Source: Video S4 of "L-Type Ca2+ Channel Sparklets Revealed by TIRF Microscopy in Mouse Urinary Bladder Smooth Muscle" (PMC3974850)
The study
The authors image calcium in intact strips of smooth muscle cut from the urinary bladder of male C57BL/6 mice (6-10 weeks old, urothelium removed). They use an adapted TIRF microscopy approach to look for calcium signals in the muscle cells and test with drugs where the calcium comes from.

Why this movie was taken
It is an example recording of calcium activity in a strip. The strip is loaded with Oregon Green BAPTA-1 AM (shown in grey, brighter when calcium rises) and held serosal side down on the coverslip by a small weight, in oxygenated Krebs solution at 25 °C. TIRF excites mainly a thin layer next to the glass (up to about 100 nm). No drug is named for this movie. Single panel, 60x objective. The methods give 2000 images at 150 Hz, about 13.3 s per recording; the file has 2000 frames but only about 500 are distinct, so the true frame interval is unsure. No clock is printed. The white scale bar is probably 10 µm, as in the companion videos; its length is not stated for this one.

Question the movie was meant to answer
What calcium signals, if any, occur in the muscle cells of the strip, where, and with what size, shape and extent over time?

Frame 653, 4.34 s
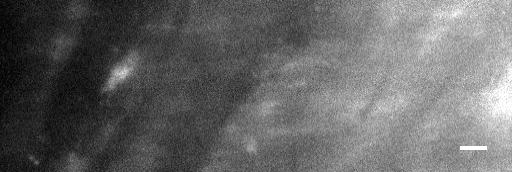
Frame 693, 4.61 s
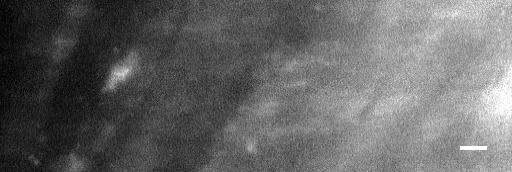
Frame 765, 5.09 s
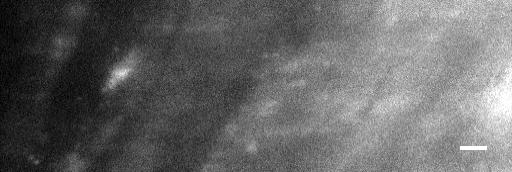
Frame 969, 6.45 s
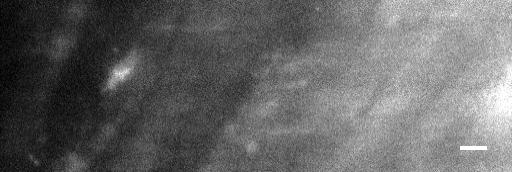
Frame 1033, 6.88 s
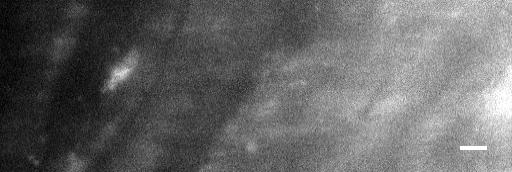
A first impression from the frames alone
The delay between two sites on one fibre shrinks over successive discharges until they fire together. Seen in the frames: at 4.3–4.85 s the signal moves in steps along the fibre, about 25 µm in roughly 0.55 s. At 6.08–6.37 s two sites about 12–15 µm apart fire in the same order with about 0.3 s delay. At 6.85 s both brighten together and the rise is among the strongest in the movie, 13–15%. Inference: the fibre may be sensitised by recent activity, so that store release runs faster, or the mode may switch from site-to-site release to a shared trigger such as depolarisation or ATP. The loss of delay together with the larger amplitude is what makes a change of mode plausible. The first sequence covers a longer distance, so only the last two delays compare directly.

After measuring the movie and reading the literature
Two calcium waves, then one near-simultaneous flash
In one strip of mouse bladder muscle, two of three calcium events crept from one hot spot to another and the third lit both at almost the same time, but whether the delay shrinks steadily depends on where it is measured, and no test shows that the earlier waves primed the fibre.

What decides the cause cannot be tested here: there is no voltage record, no drug, no cell outline, and only three paired events on one line of tissue in one movie. The one test I could run for a middle start of the third event was negative.

What is seen: three calcium events between 4.2 and 7.3 s on a line through two hot spots about 11 um apart, A (lower) and B (upper). The picture is stable to under 0.1 pixel and its mean brightness is steady. In 2 of 3 events A rises first. The first spreads through the gap to B, pauses, and goes on, 21 um in 0.55 s (about 33 um/s); the second spreads to B and just beyond (about 45 um/s). In 1 of 3, A, the gap and B rise within about 0.03 s, over about twice the area, with B's fastest rise. At A, however, this event is neither larger from its preceding dip nor faster than the second. Speeds depend on an assumed frame interval and scale bar.

The step-by-step shrinking is not established. Between A and B the half-rise delays are 0.14, 0.17 and -0.01 s, the peak delays 0.19, 0.29 and -0.03 s. Measured to a site just beyond B they do shrink, 0.48, 0.30 and 0.02 s, because the first wave paused there, and the second wave is faster. A single delay is good to only about 0.1 s, so the first two cannot be ranked. A also peaks at 0.99, 1.44 and 10.56 s (3 of 6) without a clear B response. Site pairs elsewhere in S4, and in S1 and S3, show more growing than shrinking delays, although a few in S4 do shrink; S2, with a channel blocker, has no active tiles.

I read the third event as one that began in a different way or place (about 0.6). It may be a wave from between the sites, but 16% of injected synchronous events look as V-shaped. It may be a shared trigger: a patch about 28 um beyond B peaks with it, but joins only 1 of 3 A/B events and is not generally coupled to A or B. Sensitisation stays possible (about 0.15).

The paper calls this movie's signals intracellular waves and measures no delays. The nearest opened work says that action potentials fire hot spots before a cell-wide wave in bladder cells. What is left as new is one unexplained sequence, of low interest.

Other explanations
1. Sensitisation by recent activity (about 0.15, not excluded). For: events 2 and 3 about 0.75 s apart; B still raised when event 3 began; A to beyond-B delay 0.48, 0.30, 0.02 s; speed 33 then 45 um/s. Against: A->B delay did not fall from event 1 to 2 (difference below resolution); n=3; in S1, S3 and the rest of S4 more growing than shrinking pairs, though a few in S4 do shrink.
2. Shared trigger for event 3: depolarisation, action potential or ATP (about 0.35; a mechanism within the best explanation). For: near-zero delay; patch F (210,70), about 28 um beyond B, peaks with it and half-rises at 6.73 s, 0.04 s earlier, below resolution. A lower site and F coincide at 3.16 and 11.84 s; circular-shift p=0.035, chosen post hoc. Against: F joins only 1 of 3 A/B events and has three other peaks without A/B (one at the start of the record); A-F p=0.30, B-F p=0.55; no field-wide flash; no voltage.
3. Event 3 is a wave from between A and B spreading both ways (about 0.3). For: V-shaped onsets. Against: p=0.16 against the synchronous null.
4. A and B in different, overlapping cells (about 0.15). For: no cell outlines are visible. Against: signal continuous through the gap; A-B correlation 0.50, no circular shift as high, for sites picked because they were active.
5. Movement, focus or bleaching (<0.02): a check.
(2 and 3 are alternatives inside the best explanation, so the figures are not additive.)

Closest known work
NEAREST: PMC2268754 (opened, passages): states, citing Imaizumi 1998 (original not opened), that in bladder and vas deferens cells an action potential first releases calcium at hot spots, which then start a cell-wide wave; also mentions repeated discharge sites. Same: discrete sites in bladder cells under a shared electrical trigger. Left as new: only that slow site-to-site waves and one near-synchronous event occur on the same line of intact detrusor within 3 s; its cause is untested.
PMC3974850 (source, opened): same movie; reports propagating waves, not the delays.
PMC13134435 (opened, passages): review; propagating intracellular waves in urethral muscle, asynchronous between cells; L-type action potentials spreading between detrusor cells by gap junctions. Same two modes, not in succession on one fibre.
PMC6169741 (opened, passages): action-potential waves at 2.6 mm/s in artery; cites about 1.6 mm/s for guinea-pig bladder. Differs: tissue scale.
PMC3567057 (opened, passages): quotes 2-30 um/s for intact smooth-muscle waves and says speed rises with activation. The 33-45 um/s here (timing uncertain) is just above.
PMC2424173 (opened, passages): stretched mouse bladder cells give sparks and waves; no timing between sites.
PMC3967686: opened, search words not found, not used.

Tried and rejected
First pair scan found no pair even in the main movie, so it failed its positive control and was discarded; the tile scan that replaced it recovers A/B, with overlapping tiles that are not independent. A check failed from an array-length bug and was rerun as a check. The event-3 cross-correlation lag (-0.51 s) is an edge artefact of the window. Onset intervals along the line in a check resample already smoothed data and are too narrow; the injection null of a check replaces them. F generally coupled to A or B: no. V-shaped onset in event 3: not beyond the null. My earlier wording that event 3 is strongest at both sites is withdrawn for A: it holds against the slow baseline but not from the dip before the event.

